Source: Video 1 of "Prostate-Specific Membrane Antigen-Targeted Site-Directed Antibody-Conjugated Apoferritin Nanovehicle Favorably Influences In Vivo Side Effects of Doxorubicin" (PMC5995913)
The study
The authors load the cancer drug doxorubicin (DOX) into the protein cage apoferritin, with or without antibodies against prostate-specific membrane antigen (PSMA) on its surface, and compare these carriers with free DOX in cultured prostate cancer cells and in mice bearing tumors.

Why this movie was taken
It is the free-drug recording in a set of uptake movies; the others use the carriers. Human LNCaP prostate cancer cells are treated with free DOX (the methods give 34 µM for uptake tests) and imaged by holographic quantitative phase microscopy. Grayscale is the phase image, calibrated as mass per area (pg/µm²), so brighter means more cell mass per area. DOX is itself fluorescent; the red overlay is taken to be its signal, though no colour key is given. Single panel, 359 frames; the printed clock, read as hours:minutes, runs from 00:00 to 23:52, about 4 min per frame. Scale bar 50 µm.

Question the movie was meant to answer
Does DOX fluorescence in the cells change over about 24 h, when and where, and does the cells' appearance change?

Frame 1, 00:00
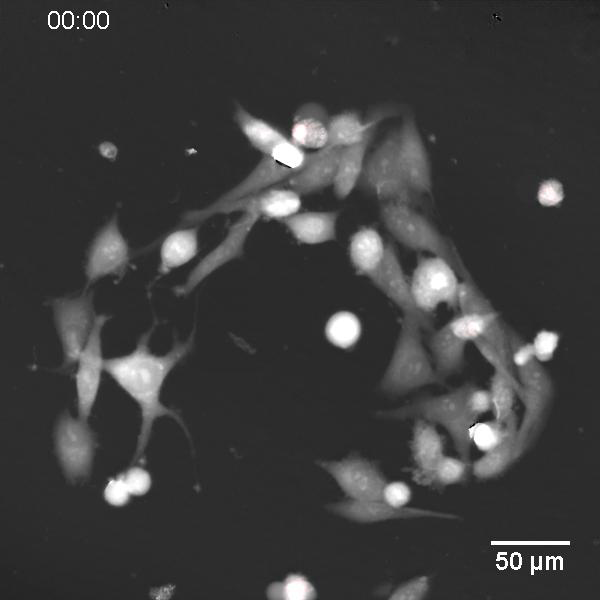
These LNCaP cells, a human line from a lymph-node metastasis of prostate cancer, grow as a loose, weakly attached network, and most look viable as the recording opens. Spindle-shaped and branched cells lie spread on the substrate, touching neighbours and extending long thin processes. Small dense spots inside several flat cells are probably nucleoli, the sites of ribosome production. Rounded cells put more mass over each unit of area and so look brighter; the smooth spheres could be in mitosis or loosely attached, while shrunken, granular ones are more likely dying.

Free DOX needs no receptor: from other work, its uncharged form diffuses across the plasma membrane, then it intercalates into DNA and traps topoisomerase II on broken strands, which can arrest or kill the cell. PSMA on LNCaP cells matters for the targeted carriers, not for this entry route.

At the start, DOX signal is faint and confined to a few compact cells, notably a granular one in the upper cluster and an isolated rounded one. Those cells probably have damaged membranes that admit drug quickly, though autofluorescence is possible. The spread cells show no evident signal, so the test is whether they gain it, where, and whether they keep their shape. DNA binding can quench DOX, so weak signal need not mean no drug.

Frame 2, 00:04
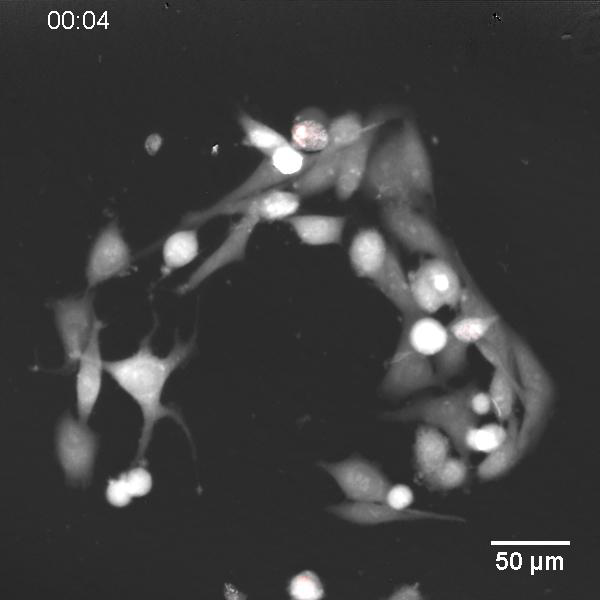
The loosest cells are being carried along by moving medium, while the attached network holds its place. The smooth sphere in the central gap travelled about 54 µm in four minutes and now lies against or over the spread cells opposite. That is far faster than epithelial cells normally crawl, and small debris drifted the same way, so flow is the likely cause, perhaps left over from adding the drug. This makes the sphere a detached or barely attached cell, with mitosis no longer needed to explain its roundness, though not excluded. The paired spheres beside the branched cell stayed put, so they have some anchorage.

The isolated DOX-positive cell has gone from view, probably swept away, so its lost signal is not drug efflux. DOX signal persists in the granular upper cell and a compact spindle cell in the right-hand strand. The spread cells keep their shape and show no evident signal; four minutes is too short to judge uptake.

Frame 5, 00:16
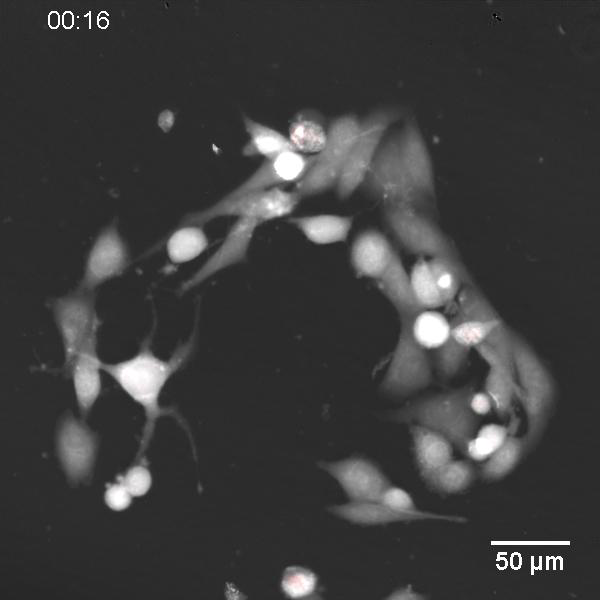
The medium has nearly settled, so the cells' own shape changes now dominate. The displaced sphere moved only about 5 µm in 12 minutes, against 54 µm in the preceding four, which supports leftover flow and suggests that it has lodged on its neighbours.

Compact cells are redistributing their mass. One below the upper cluster turns from a smooth oval into a flatter, granular body, and the small sphere between the two lower spindle cells loses height, probably by spreading or by settling. Along the right-hand strand, neighbouring cells draw apart and open a gap, probably by actomyosin contraction at weak contacts. LNCaP cells do this without drug too, so it is not yet evidence of toxicity.

A small sphere in that strand now shows faint DOX signal, while the granular cell, the compact spindle cell and the cell at the lower edge keep theirs. Spread cells still show none, so detectable uptake remains limited to compact, possibly compromised cells.

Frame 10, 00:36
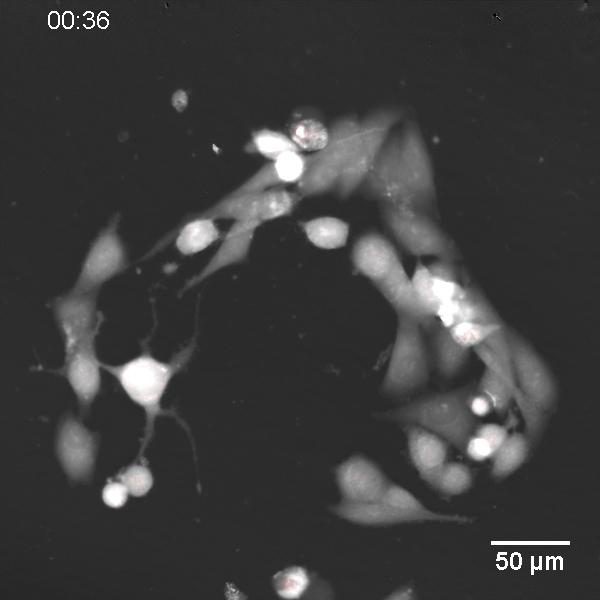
The detached sphere on the right-hand strand has probably entered execution-phase apoptosis. It is smooth until 00:20, but by 00:24 its surface has broken into dense, irregular lobes. It then shifts roughly 20 µm in a few minutes, first onto the DOX-positive spindle cell and then back among its neighbours, so it had not firmly lodged there. In apoptotic cells, caspases activate ROCK1, and actomyosin contraction squeezes out blebs. Its early detachment suggests that it may have been committed before the drug acted; blebbing at cell division is less likely without two daughters. It is so dense that it saturates the phase display, which hides any DOX inside it, so its drug load is unknown.

Elsewhere, some spindle cells shorten and thicken as they withdraw their tips, whereas the small sphere between the lower spindle cells flattens further, favouring spreading.

The spindle cell's DOX signal returns once the blebbing body moves off it. The small right-hand sphere keeps a faint, fluctuating signal, lowest at 00:36 as its core becomes denser. Spread cells still show none.

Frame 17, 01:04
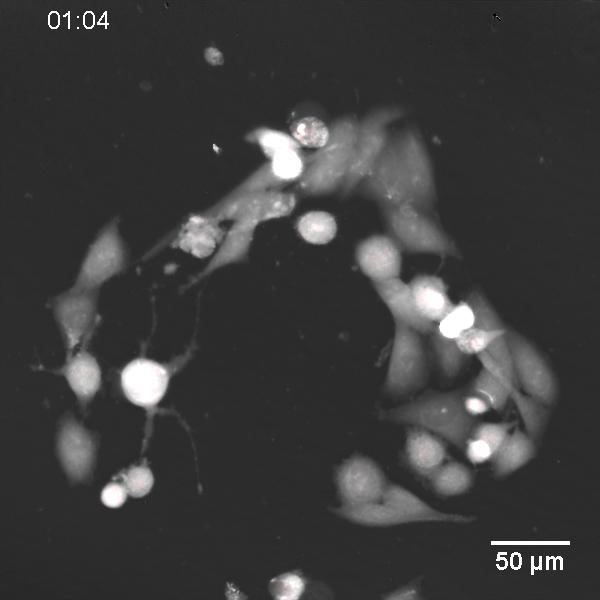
Several cells are now rounding or contracting, and one more has broken into violent blebbing. The compact oval cell below the upper cluster goes from smooth to a cluster of lobes between 00:36 and 00:40, then gathers into a tighter, granular mass by 01:04. This fits ROCK-driven apoptotic blebbing, and it shows no evident DOX signal, so the drug's role is unproven.

The branched cell pulls its body into a smooth sphere and loses its link to the left-hand neighbour, while other thin processes stay anchored as probable retraction fibres. Mitotic rounding or stress contraction could do this. Several other cells round up, and the right-hand gap widens.

The blebbing body on the right elongates, then settles into a smooth, two-lobed shape, which weakens my apoptosis call; late cytokinesis is possible.

DOX persists in the granular cell and in the small right-hand sphere. Very faint speckle now appears over some other rounded cells, too weak to count as uptake yet; spread cells remain without clear signal.

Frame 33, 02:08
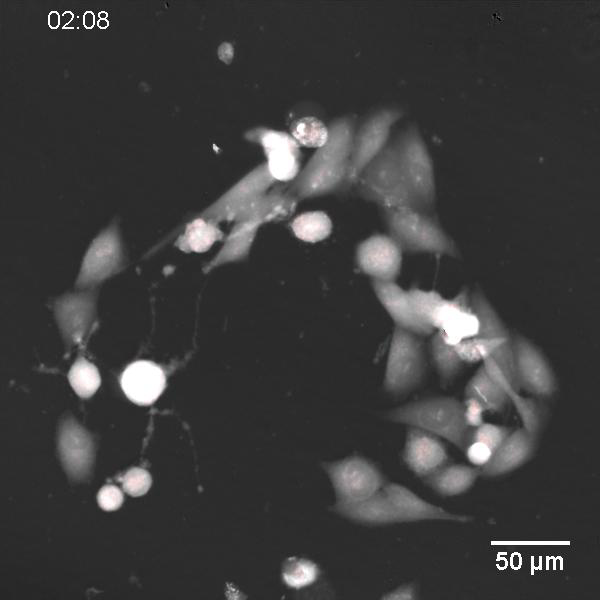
DOX is now detectable beyond the compromised cells, consistent with gradual entry of free drug. Faint speckle builds over the oval cell in the central gap and several rounded cells along the right-hand strand. It also appears weakly over a few spread cells, perhaps at their nuclei, though thicker cells hold more drug along the light path.

The blebbed cell below the upper cluster gathers its lobes into a compact mass and gains clear signal, as expected if its membrane is failing. The small DOX-positive sphere on the right loses its smooth, dense form and becomes irregular, probably breaking up.

The branched cell stays a single sphere for an hour while its processes thin and bead, favouring retraction or stress, although mitotic arrest remains possible. Its left-hand neighbour condenses similarly. In the upper cluster, spread cells separate more distinctly, suggesting weakening contacts, while the bright rounded cell on the right converges on the two-lobed body, arguing against fission there. Most spread cells remain attached.

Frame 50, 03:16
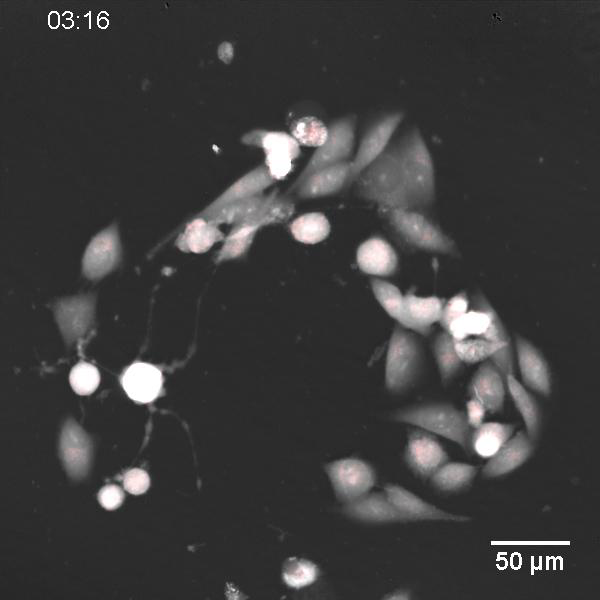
Free DOX is now reaching attached, living-looking cells as well as compromised ones. Between 02:08 and 03:16 the faint signal builds gradually, about doubling over the whole field, and persists over many spindle cells in the right-hand strand, the upper cluster and the left-hand group. Where dense, nucleolus-like spots mark the probable nucleus, the drug patch tends to lie a few micrometres to one side of them. Perinuclear cytoplasm or organelles therefore fit at least as well as the nucleus, although no nuclear boundary is resolved and DNA-bound drug may be quenched.

The attached cells also draw in. Upper-cluster cells narrow and separate, and the long spindle cell on the right withdraws its upper process, leaving a short, tapered body. The rounded cell at the top of that strand becomes denser as it shrinks in outline, so its mass is probably being packed into less area. Actomyosin contraction with weakening adhesion would explain all this; an early drug effect is plausible but unproven.

The branched cell stays round and undivided, its edge now slightly uneven, while its left-hand neighbour completes rounding. Prolonged retraction still fits best.

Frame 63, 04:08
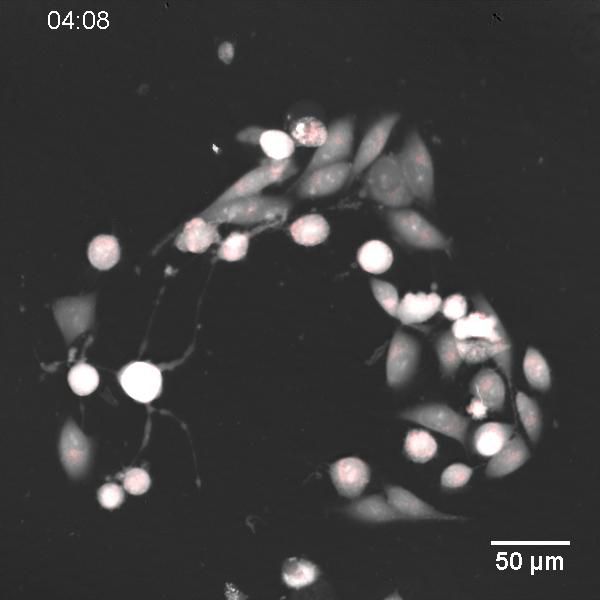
Loss of adhesion is spreading through cells that were still attached at 03:16. The tapered cell at the upper left withdraws its tips and is nearly spherical by 03:52. The spindle cell below the upper cluster rounds over the same period, still tethered by a thin strand, and two cells in the lower right strand follow by about 04:00. So many asynchronous roundings without a visible division favour contraction and detachment over mitosis, especially as DOX is known to block mitotic entry; drug stress is plausible.

Some cells go further. A compact cell in the right-hand strand grows a row of lobes, clear by 04:00, and the small DOX-positive body becomes knobbly, consistent with apoptotic blebbing. The neighbouring dense body is also lobed again, which weakens my late-cytokinesis suggestion.

In the upper cluster, one broad flat area resolves into two cells as they contract apart. DOX speckle persists and looks stronger over newly rounded cells, but their greater thickness could explain that without more uptake.

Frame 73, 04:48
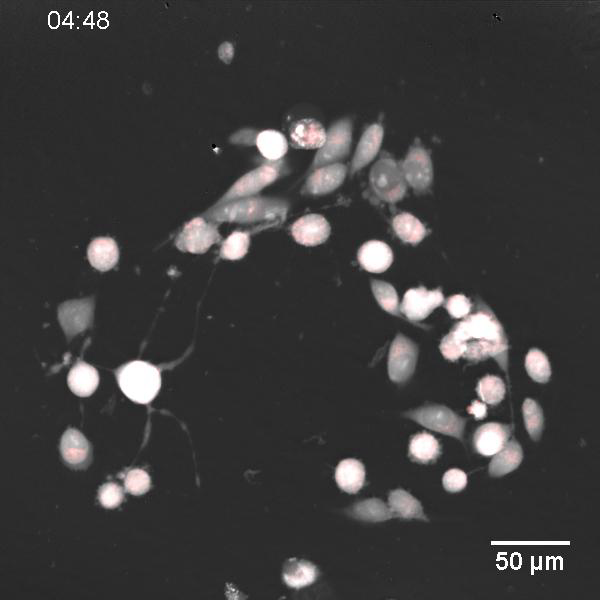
Contraction is now taking in cells that were still spread at 04:08, and none visibly divides. The spindle cell on the lower edge of the upper cluster pulls in its tip and is compact by about 04:36. The flat cell above the knobbly DOX-positive body becomes a sphere over the same period, and the lower-left spindle cell shortens to an oval. The bottom pair withdraws its long tip. Actomyosin tension outlasting adhesion probably drives this. Several rounded cells carry short bumps around their edges, which could be retraction fibres or small blebs.

A different change starts at the right end of the upper cluster. As its two flat cells draw in, smooth, round, pale blebs appear around them, several by about 04:32. They hold little mass, so fluid probably pushes out membrane that has come off the actin cortex.

The lobed compact cell exchanges its row of small lobes for fewer, broader ones without fragmenting, so its blebs are probably still dynamic. The flat cell beside the neighbouring dense body gathers against it and shows clearer DOX speckle. Over the field, summed DOX signal rises by about a third in these 40 minutes, so uptake advances alongside contraction, though thickening may lift weak signal into view.

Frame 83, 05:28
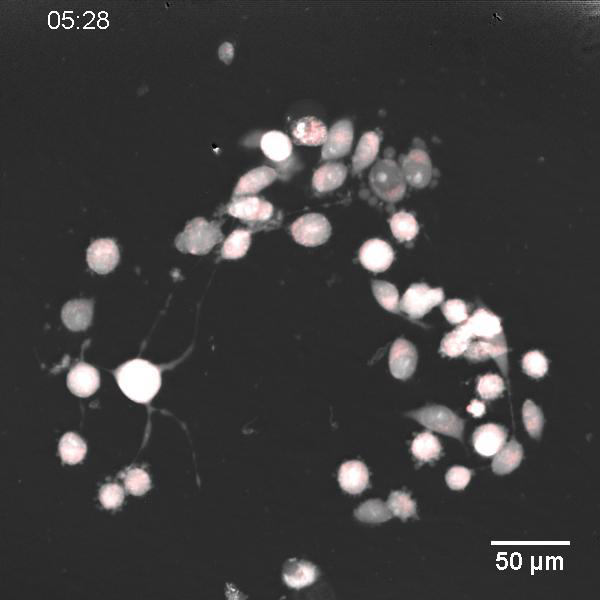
Two cell-death-like behaviours can now be told apart. At the right end of the upper cluster, the smooth, round, pale blebs on the two flat cells enlarge and multiply. These hold little mass, unlike the dense lobes of the compact cells, so they are probably fluid-filled protrusions where membrane has come off the actin cortex. Swelling with failing ion balance is plausible; rupture is not shown. In the left one, DOX signal sits mainly beside the pale disc with its single dense spot; if that is nucleus and nucleolus, the drug is not obviously concentrated there, although DNA quenching could hide it.

The cell that blebbed violently at 00:40 pales too, and its summed phase mass falls by about 14% and its visible DOX by half. Swelling alone would not remove mass, so it is probably leaking.

Elsewhere, contraction continues. The two left-hand spindle cells of the upper cluster shorten abruptly between about 05:00 and 05:16, and the angular left-hand cell and outermost right-hand cell round up, the latter with a bumpy margin. No cell visibly divides. DOX looks clearer in the shortened cells, but thickening could explain that.

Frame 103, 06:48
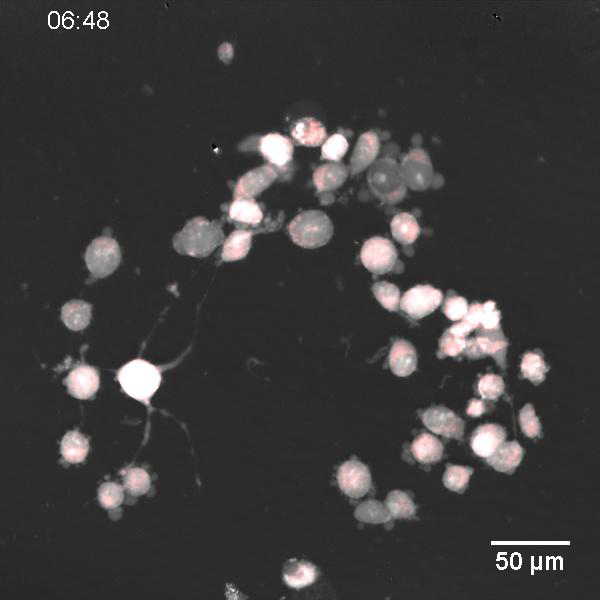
Swelling with pale blebbing is now spreading from the two cells at the end of the upper cluster to many rounded cells. Round, low-mass blebs grow around the lower-left pair, the outermost right-hand cell and the sphere below the upper cluster. This makes blebs likelier than retraction fibres for many of the bumps I noted earlier. That sphere, the oval cell in the central gap and the uppermost left-hand cell also become paler while broadening. The oval and the uppermost cell widen by about 34% and 20% in area but lose only 2% and 8% of their summed phase mass, so swelling or flattening, not loss of contents, explains most of the paling. With blebs growing, water entry after failing ion control is the likelier of the two.

Other cells still contract: one upper-cluster cell condenses into a dense sphere between about 05:40 and 06:08, and the lower-right spindle cell withdraws its tips. The lobed compact cell smooths into an oval, weakening its apoptosis call, while its dense neighbour becomes more finely lobed. The branched cell holds its round form.

Total DOX signal still rises, by about a quarter, but it drops by 40–50% in the pale oval and uppermost left-hand cells, as if diluted below detection or partly released. Its greater visibility in the paling sphere may only reflect the dimmer phase signal.

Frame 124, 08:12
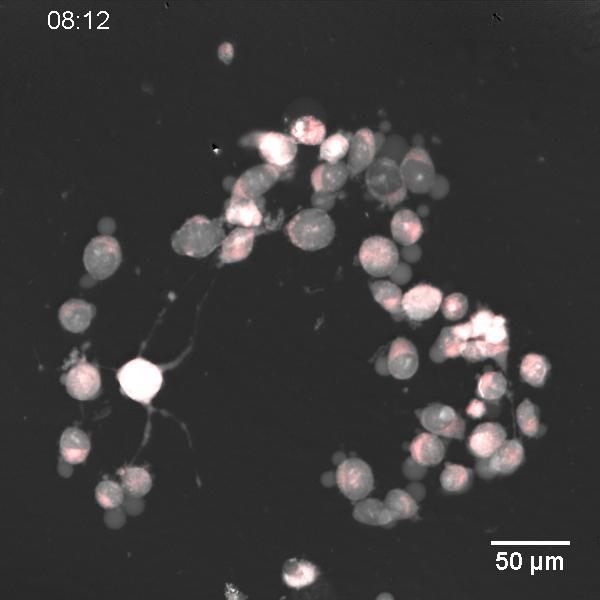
The rounded cells are moving further into swelling-type injury: their small blebs give way to fewer, larger ones, some about 12 µm across, under the lower-left pair and beside the upper right-hand spheres. These blebs stay pale and show no evident DOX, so they are probably watery protrusions lacking organelles. Growth over tens of minutes without retraction suggests the actin cortex no longer rebuilds beneath them, as when ATP or ion control fails.

Many cell bodies also pale. The small sphere beside the dense lobed body thins gradually, then between 08:00 and 08:04 loses about a third of its summed phase mass, leaving a dim disc with a compact DOX-positive core. Swelling or flattening would have kept that sum, so membrane rupture with rapid loss of contents is the best reading. Most of its DOX stays behind, so the visible drug is probably bound to retained structures.

DOX increasingly forms a cap beside a pale disc, clearest in the lower-left cell and the isolated oval right-hand cell. If the disc is a swollen nucleus, visible drug is mainly cytoplasmic, with DNA quenching still possible. Total signal barely rises in this interval. The branched cell remains dense and unblebbed, so injury is asynchronous.

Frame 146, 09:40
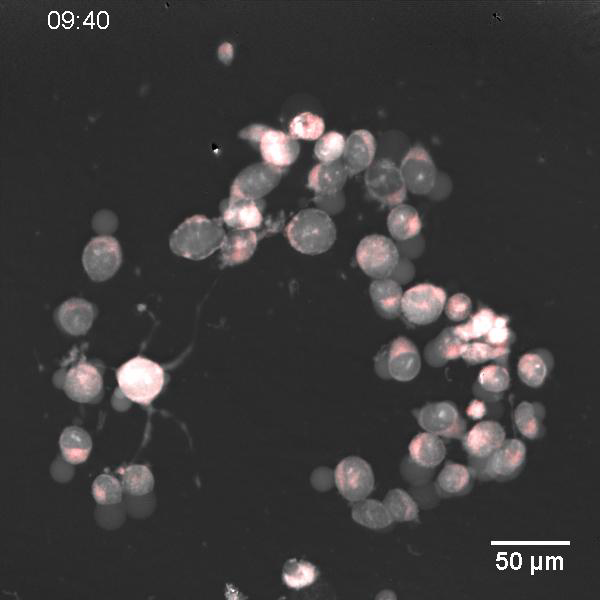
The swelling injury has now reached the branched cell, the most resistant so far. After hours as a dense, smooth sphere, it puts out a pale bleb low on its side by about 09:12, and its body dims steadily while widening slightly, as expected if water is entering. One thin process breaks loose between 09:24 and 09:40 and its beaded end springs back toward the cell, so some tension remained in it. The faint DOX that now shows across this cell may partly be unmasked by the dimmer phase signal.

Elsewhere, blebs keep growing, reaching nearly 20 µm under the lower-left pair, and become fainter as they enlarge, which suggests dilution. None visibly retracts, supporting lost cortical repair, probably from failing ATP or ion control. The large oval cell in the right-hand strand also pales, leaving DOX mainly along its edge and in a central patch.

DOX caps remain beside the pale discs, so drug distribution changes little. No cell respreads or divides, and whole-cell rupture is not evident.

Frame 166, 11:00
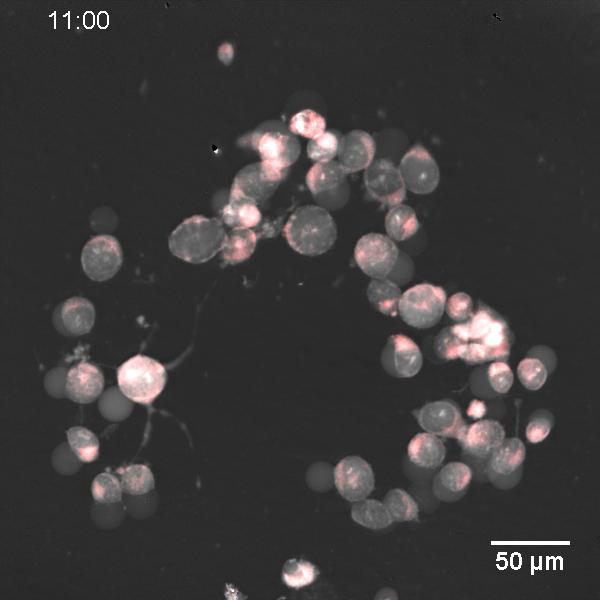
Injury is moving past steady swelling: bleb fates diverge, while several cell bodies shrink. The upper right-hand cell's pale bleb shrinks between 10:08 and 10:20 and disappears, yet the cell's summed phase mass stays level and its body widens slightly. Its contents therefore probably drained back as the neck opened and bleb and body merged; rupture would have lost them, and no pinched-off sphere is seen. The branched cell's bleb instead grows from about 13 to 22 µm, so its neck still passes fluid under pressure; its processes stay anchored.

The outermost right-hand cell and the lower-left cell contract into smaller, angular bodies beside their blebs, probably as cytoplasm is expelled or collapses around organelles. In the upper cluster, a dense cell pales on one side and leaves compact DOX-positive masses, the pattern already seen in its neighbours.

DOX caps become tighter and brighter in these shrunken cells, and the discs stay largely unmarked. Total signal rises by about a fifth, and it also rises in the central oval cell, which hardly shrinks, so packing alone does not explain it. More bound drug or less quenching is plausible. No cell recovers its spread shape.

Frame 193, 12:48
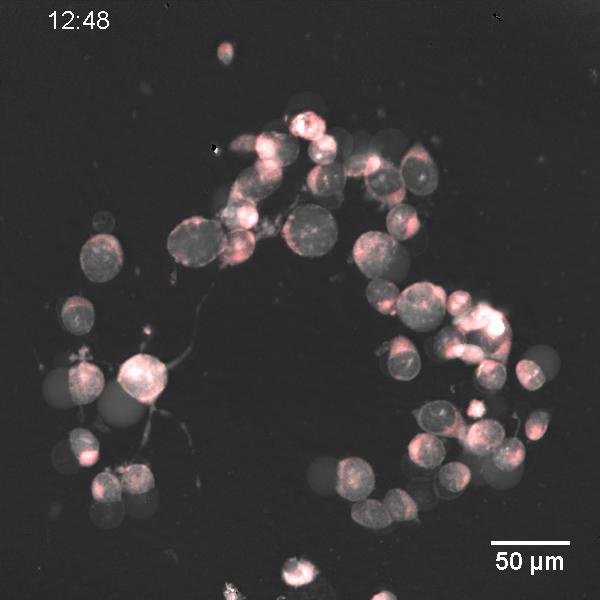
Some blebs are now failing while others keep inflating, so the injured cells probably differ in whether their membranes still hold. The isolated oval right-hand cell loses its bleb between 11:00 and 11:08, leaving a crumpled remnant beside the body, and about 16% of its phase mass goes with it; rupture with rapid loss of contents fits best. By 11:20 a cell in the upper cluster has lost the bleb beneath it, and its round neighbour has collapsed into a flattened crescent, probably by the same process. By contrast, the branched cell's bleb grows from about 22 to 30 µm, and its left-hand neighbour's also enlarges, so those membranes probably still contain fluid.

The dense lobed body on the right opens around a paler area late in the interval, pushing its DOX-positive masses apart; swelling inside this cell or clump is probable.

In the collapsed crescent, DOX becomes a compact patch, consistent with retained drug packed together. Total DOX signal rises by about a quarter, so drug is probably still binding as membranes fail. Elsewhere caps persist beside discs with sharper outlines and dense spots, strengthening the swollen-nucleus reading, though quenching could still hide nuclear drug.

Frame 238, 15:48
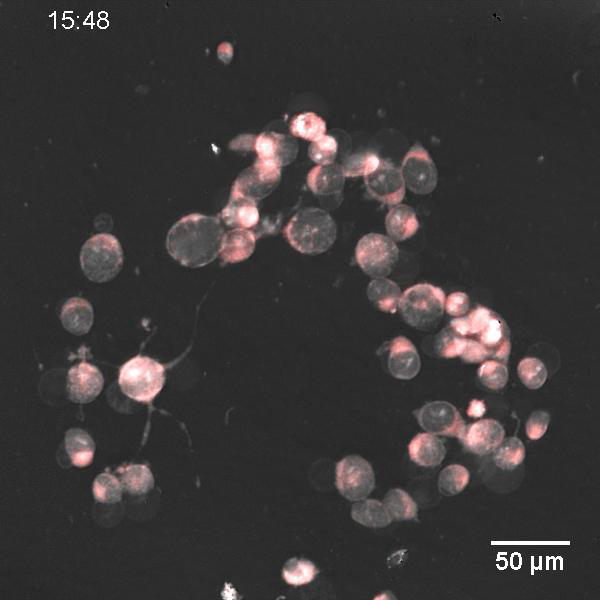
The remaining blebs are losing their contents, which points to failing membranes across most of the injured cells. The outermost right-hand cell's bleb fades by about 13:20, the branched cell's by 13:48 and its left-hand neighbour's by 14:16. In several, a thin, round outline remains while the inside comes close to the mass density of the medium. Over these three hours, the outermost right-hand cell, lower-left cell and central oval each lose about 20% of their summed phase mass, so contents leave rather than merely dilute. Soluble protein has probably leaked through a permeable membrane that did not collapse, as expected late in necrosis; a membrane dye would be needed to prove it. The branched cell keeps its dense body and anchored processes, but from about 13:08 a second, nearly empty bleb grows on its opposite side.

In the dense lobed body, DOX-positive masses gradually draw together and fill the paler gap, so the swelling I proposed there did not continue.

Most cell bodies now barely move or change shape, and none respreads. DOX caps persist beside the discs while total signal climbs by about a quarter, so drug probably goes on binding residual cytoplasm or organelles without visible redistribution.

